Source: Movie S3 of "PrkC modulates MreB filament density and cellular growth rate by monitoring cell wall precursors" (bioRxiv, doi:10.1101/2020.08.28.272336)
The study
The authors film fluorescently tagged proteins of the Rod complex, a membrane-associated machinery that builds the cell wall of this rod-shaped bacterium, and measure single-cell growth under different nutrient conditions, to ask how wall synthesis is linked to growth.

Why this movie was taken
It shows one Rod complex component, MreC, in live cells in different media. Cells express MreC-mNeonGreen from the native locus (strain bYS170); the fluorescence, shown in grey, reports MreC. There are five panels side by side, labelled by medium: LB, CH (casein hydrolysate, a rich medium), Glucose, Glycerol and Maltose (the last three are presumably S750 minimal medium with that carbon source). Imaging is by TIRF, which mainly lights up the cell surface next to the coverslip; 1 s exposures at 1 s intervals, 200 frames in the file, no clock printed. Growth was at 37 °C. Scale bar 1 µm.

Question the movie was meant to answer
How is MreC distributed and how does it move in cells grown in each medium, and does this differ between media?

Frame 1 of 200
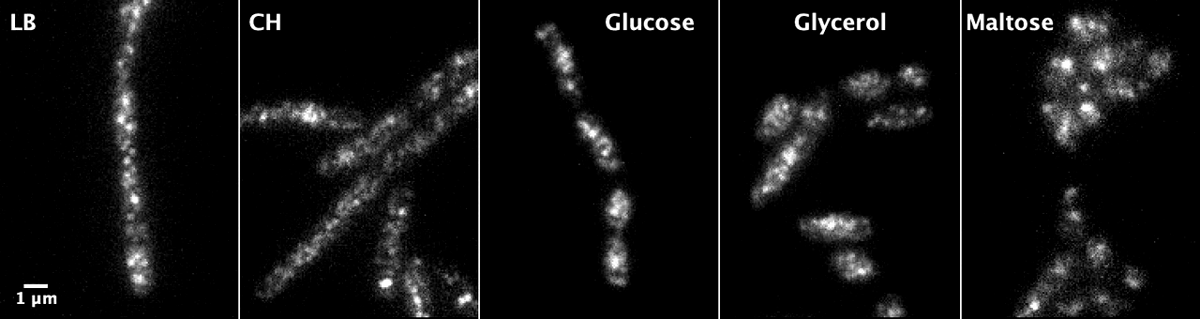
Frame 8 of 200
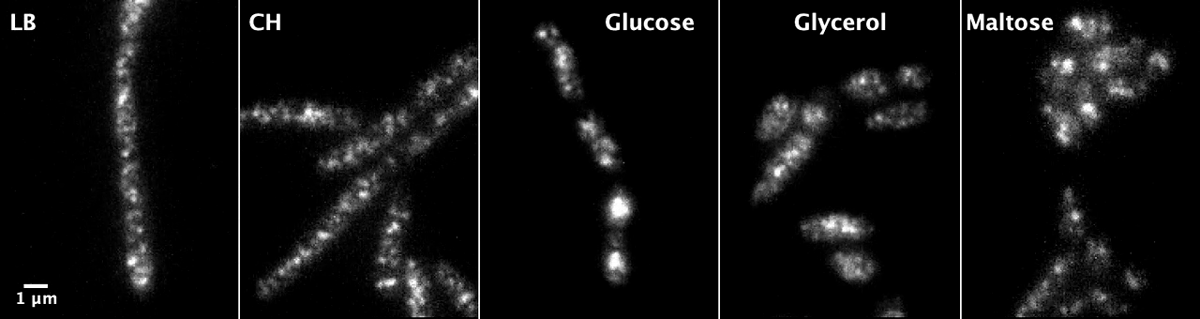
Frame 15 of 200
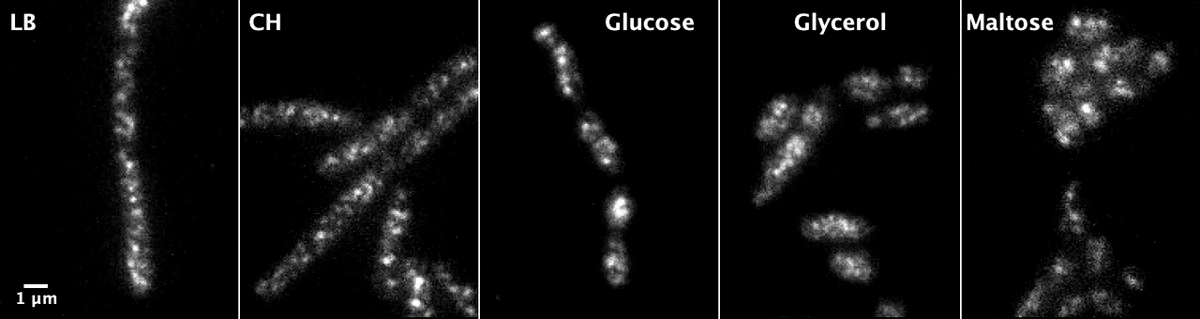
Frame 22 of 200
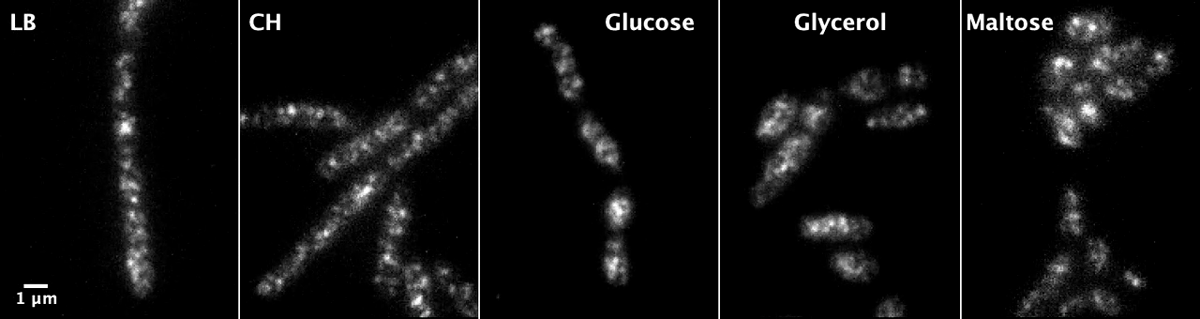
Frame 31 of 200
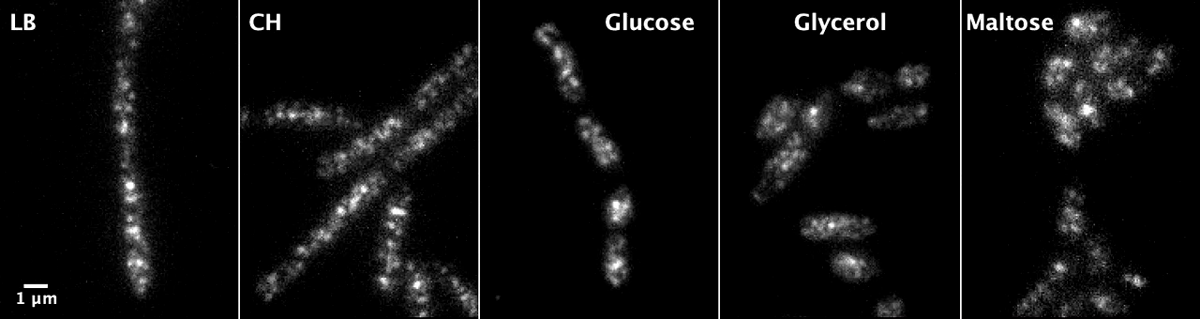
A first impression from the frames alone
One site at a maltose cell end switches a MreC focus on and off repeatedly. Seen: a compact focus is present at frame 1, weak or lost over frames 6-15, clear again at 38-47, dim at 63-69, back at 74-76, bright at 91-93, and strong at 117-120 before fading by 126. By eye on the contact sheets it returns each time to within roughly 0.1-0.2 µm of the same place. The notes treated some of these as separate new foci. Established: working Rod complexes travel around the sidewall and are thought to avoid poles. Inference: a fixed landmark, such as a pole, old septum, cell contact or lasting scaffold, may repeatedly capture idle MreC in poor medium. Blinking, or a lasting polar cluster moving in and out of the illuminated layer, could look the same.

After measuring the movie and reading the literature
One MreC spot flickers but rarely disappears
In one slowly growing bacterium, one spot of the wall-building protein MreC stays near one place for about 100 seconds while its brightness changes about fourfold, and it is one of 8 of 33 similarly persistent bright spots in the same panel, so it is not exceptional.

The tests that would show a capture site at a cell pole could not be run or came out negative. There is no pole or membrane marker, no exchange measurement and no fixed-cell control. The two comparisons that could be run, against other bright spots in the same panel, show nothing special.

At the end of one cell in the maltose panel, MreC fluorescence does flare at frames 44, 75, 90 and 117. But it does not switch off. A focus is fitted near the same place in almost every bin from frame 36 to 135, with amplitude between about 45 and 200 grey levels, and a peak is present in 82% of frames 1-131. The frame-1 focus counted by the first reader is 0.2 µm away and moving. What is seen is one lasting focus that flickers about fourfold.

Four selected flares lie within 33 nm RMS. Under one automatic rule applied to all spots, however, the site's scatter is 2.30 px, against a median of 2.22 px for the 12 Maltose spots with three or more flares. Seven of 33 Maltose spots flare at least as often, and 8 of 33 are present in 60% or more of frames, compared with 2 of 400 random pixels. So lasting spots are real in this panel, and this is one of them.

The flares move at only 4-14 nm/s, with no shared direction, slower than the plotted 32 nm/s for MreC in maltose. The same tracker sees motion in CH (median 21.5 nm/s). A tie to poor medium is not shown: LB has 8 of 23 persistent spots and 46% slow flares, while Glucose has 1 of 16.

A low-motility MreC focus with changing content is the most likely reading, but the cause of the flicker is untested. mNeonGreen switches between bright and dark (PMC6031688), and foci moving in the illuminated layer could add to it; the 0.38 correlation with the ring below and temporal smoothing of the file speak for caution.

The source paper says most MreC is diffusive in slow growth and cites this movie. Its figures on MreC give densities, velocities and abundance only. The nearest known result is constrained MreB patches (PMC5467245), with elongasome pauses (PMC11208587) and static RodA/PbpH spots (PMC7468405). What is left as new is one MreC example of known behaviour.

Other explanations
(1) A fixed landmark (pole, old septum, contact) that repeatedly captures MreC: 0.10. Needed tests: a membrane or pole marker and the end-of-movie phase image (neither available); more recurrence than matched spots (ran, negative: 7 of 33 equal or exceed it); tighter return than matched spots (ran, negative: 2.30 against a median of 2.22 px). For: the four chosen flares are tighter (0.76 px) than random positions in a footprint of sigma 2-4.6 px (post-hoc p 0.003 to 3e-5), but adding the two early foci gives 0.56 to 0.003. By eye on the position map about half of the 8 persistent spots lie near visible cell edges or ends, without a marker and with no count against chance.
(2) mNeonGreen switching as the only cause: 0.15. mNeonGreen switches between bright and dark under 488 nm light (PMC6031688). Flares at half height last about 14-23 s for frames 44, 90, 117, so many molecules would have to vary together. Needs fixed cells; not available.
(3) Geometry: foci crossing a narrow visible end (about 12 px, 0.5 µm) or moving in and out of the TIRF layer: 0.12. No consistent crossing in the four flares, but the ring-below correlation of 0.38 and the moving frame-1 focus keep this open.
(4) Chance or display artefact: 0.03.

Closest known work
NEAREST: PMC5467245 (opened), MreB patches by TIRF in B. subtilis and E. coli, classed as directed, random or constrained; constrained patches suggested to be stalled or recruiting partners. Same: foci of the same machinery that stay in place. Differs: MreB, no repeated flares at one site.
PMC11208587 (opened): B. subtilis MreB filaments motile 81% of the time; median paused lifetime 27 s. Ours lasts about 100 s, is MreC.
PMC7468405 (opened): RodA and PbpH spots static, vanishing in place, or stop-and-go. Not MreC.
PMC7089770 (opened): E. coli PBP2 molecules bind an immobile envelope component and switch between immobile and moving. Other organism and protein.
PMC555950 (opened): GFP-MreC uniform, brighter at septa because two membranes adjoin.
PMC6031688 (opened): mNeonGreen photoswitching in B. subtilis.
LEFT AS NEW: only one MreC example of a flickering, lasting focus.

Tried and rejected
Global-threshold on/off counting: site gave 1-3 merged episodes because the focus rarely goes off; replaced by prominence counts. Footprint p values: post hoc and dependent on which flares are included; not relied on. Excess recurrence and tighter return against matched spots: negative. Link to poor medium: not supported because of LB. Duration of the frame-75 flare: 56 s at half height, not separable, not used. Whole-panel drift: rejected.

